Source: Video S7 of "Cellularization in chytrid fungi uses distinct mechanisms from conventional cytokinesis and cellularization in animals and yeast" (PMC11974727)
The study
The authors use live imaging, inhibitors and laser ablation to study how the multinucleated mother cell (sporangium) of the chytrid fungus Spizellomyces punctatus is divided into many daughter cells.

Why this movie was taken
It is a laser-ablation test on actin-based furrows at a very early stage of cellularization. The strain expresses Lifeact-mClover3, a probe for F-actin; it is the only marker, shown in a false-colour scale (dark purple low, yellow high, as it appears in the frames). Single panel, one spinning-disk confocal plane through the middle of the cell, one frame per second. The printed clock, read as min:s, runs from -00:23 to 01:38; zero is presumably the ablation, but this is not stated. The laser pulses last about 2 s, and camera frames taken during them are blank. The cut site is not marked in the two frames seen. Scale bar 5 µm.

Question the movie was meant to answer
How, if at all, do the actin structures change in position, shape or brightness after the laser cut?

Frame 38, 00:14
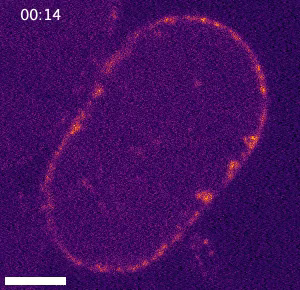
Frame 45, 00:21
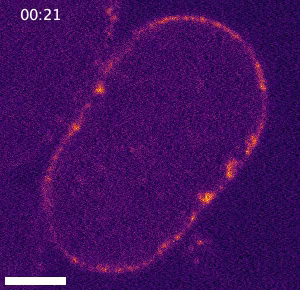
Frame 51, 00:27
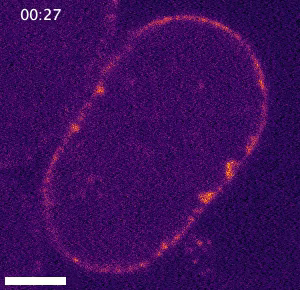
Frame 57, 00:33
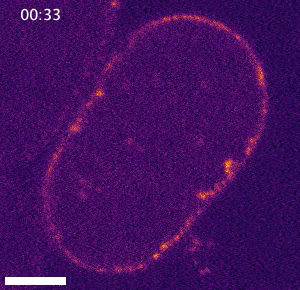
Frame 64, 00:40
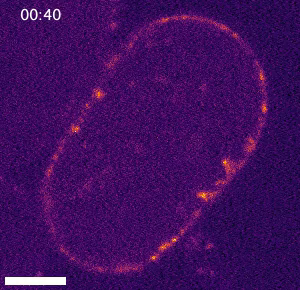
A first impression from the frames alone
After a pause, the furrow regrows at an almost constant rate at the same site. Seen: depth stays near 0.6 µm until about 00:09, then rises steadily to about 1.6 µm by 00:49 (about 0.024 µm/s). Lifeact brightness is near its pre-cut level by about 00:33, before depth recovers. Inference: steady advance with actin restored first suggests growth limited by a constant process such as polymerization or membrane delivery, rather than elastic return, which should slow as it nears its end point. A surviving fold or a nucleating site could mark the place. The uncut neighbour shows no such sustained advance in the same period.

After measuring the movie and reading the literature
One cut actin furrow regrew in 45 seconds
In one chytrid mother cell, one laser-cut actin furrow shrank for about 8 seconds, regained actin and then its old depth in about 45 to 55 seconds near the same place, while two uncut furrows beside it also grew and shrank, though less.

This is one cut furrow in one cell. The tests that would decide the cause, repeat Stage 1 cuts, a membrane dye during a cut, and cuts under inhibitors, are not in the data.

The regrowth itself is seen. Short actin spikes point inward from the cortex at this stage. The cut one stood at about 1.6 µm, kept shortening to about 0.85 µm at 7-9 s, and was back to 1.66 µm at 49-56 s. Single frames and three thresholds agree. Actin returned before depth: its signal was fully back by 21-33 s, depth by 46-54 s, whichever baseline was used.

The claimed pause and steady rate fare less well. Retraction runs straight into regrowth at about 8 s, and 10-s rates vary between 0.010 and 0.027 µm/s. From 8 to 42 s a sigmoid fits better than a line. From 8 to 60 or 75 s a constant ramp that stops fits best, so a steady process with a stop is not excluded; a simple elastic return fits much worse. Fits to one correlated trace cannot name a mechanism.

The uncut structures weaken the case further. Both rise, by 0.51 and 0.39 µm within 45 s, against 0.82 for the cut furrow, and both reach 0.0206 µm/s over 17 s. The neighbour makes almost no net advance from 9 to 42 s, as the first reader noted, because it dips and then grows. What remains special to the cut furrow is the larger rise after a drop locked to the cut. The place is only roughly kept: the tip drifts about 0.4 µm by 40 s and 0.8 µm by the end.

One reading of mine also failed. In the images the returning actin looked like a broad cap that narrowed into a spike, but its measured width, 0.72 to 0.86 µm through 60 s, is close to that of uncut structures.

The source paper reports Stage 1 recoil, and recoil of around nine seconds followed by repair for Stage 3 (Figure 6; Figures S5 and S6). This cell follows the same order, so ordinary repair is the best account, with normal furrow fluctuation as the main rival. An embryo's actin band also heals within about 10 to 15 s of a cut. A surviving membrane initial could hold the place, since initials last for minutes in media-7, but that is untested. None of the three other movies viewed shows a cut. What is left as new is small: one early furrow followed through its regrowth.

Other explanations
1. Ordinary fluctuation alone, with the cut only resetting the start. FOR: 2 of 2 uncut structures rise 0.39-0.51 µm within 45 s, and reach 0.0206 µm/s over 17 s. AGAINST: the target rises 0.82 µm, starting from a drop locked to the cut. Only two comparisons, so this is weakly excluded: about 18%.
2. A constant process (polymerization or membrane delivery) that stops at the old depth. FOR: ramp-then-stop fits best over 8-60 and 8-75 s. AGAINST: 10-s rates differ and a sigmoid wins over 8-42 s. Mechanism untested: about 12%.
3. Passive elastic return. AGAINST: a single exponential fits worse by over 40 AICc over 8-60 and 8-75 s and depth first falls. About 2%.
4. Another part of the furrow entering the single plane. FOR: tip drift. AGAINST: continuous track. About 8%.

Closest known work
Nearest: PMC11974727 (source; opened in passages, figures viewed): same organism and method, recoil then repair after Stage 3 cuts. Left as new: one Stage 1 furrow followed through regrowth, with actin signal back before depth.
PMC12916326 (opened in passages): an embryo's cytokinetic actin band heals within about 10 to 15 s of a laser cut. Same kind of local repair; differs in being a band, not a spike from the cortex.
PMC9895069 (opened in passages): laser wounds at the Dictyostelium furrow speed constriction; a membrane pore, no severed furrow.
PMC11118565 (not opened; abstract opening): zyxin in stress-fibre repair.
The literature searches run found no paper on regrowth of a cut chytrid furrow; that is a limited search.

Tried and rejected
My earlier claim that a broad actin cap narrows into a spike: the width measurement does not support it, so it is withdrawn as a finding. A polar cortex trace failed at the scale bar and bent into furrows; a curve fitted to the outer edge replaced it. Threshold 45 breaks up late. A normal ingression speed from media-7 was not measurable because tips leave the plane. Media-5 and media-6 carry nuclei or tubulin with FM4-64 and no cut.

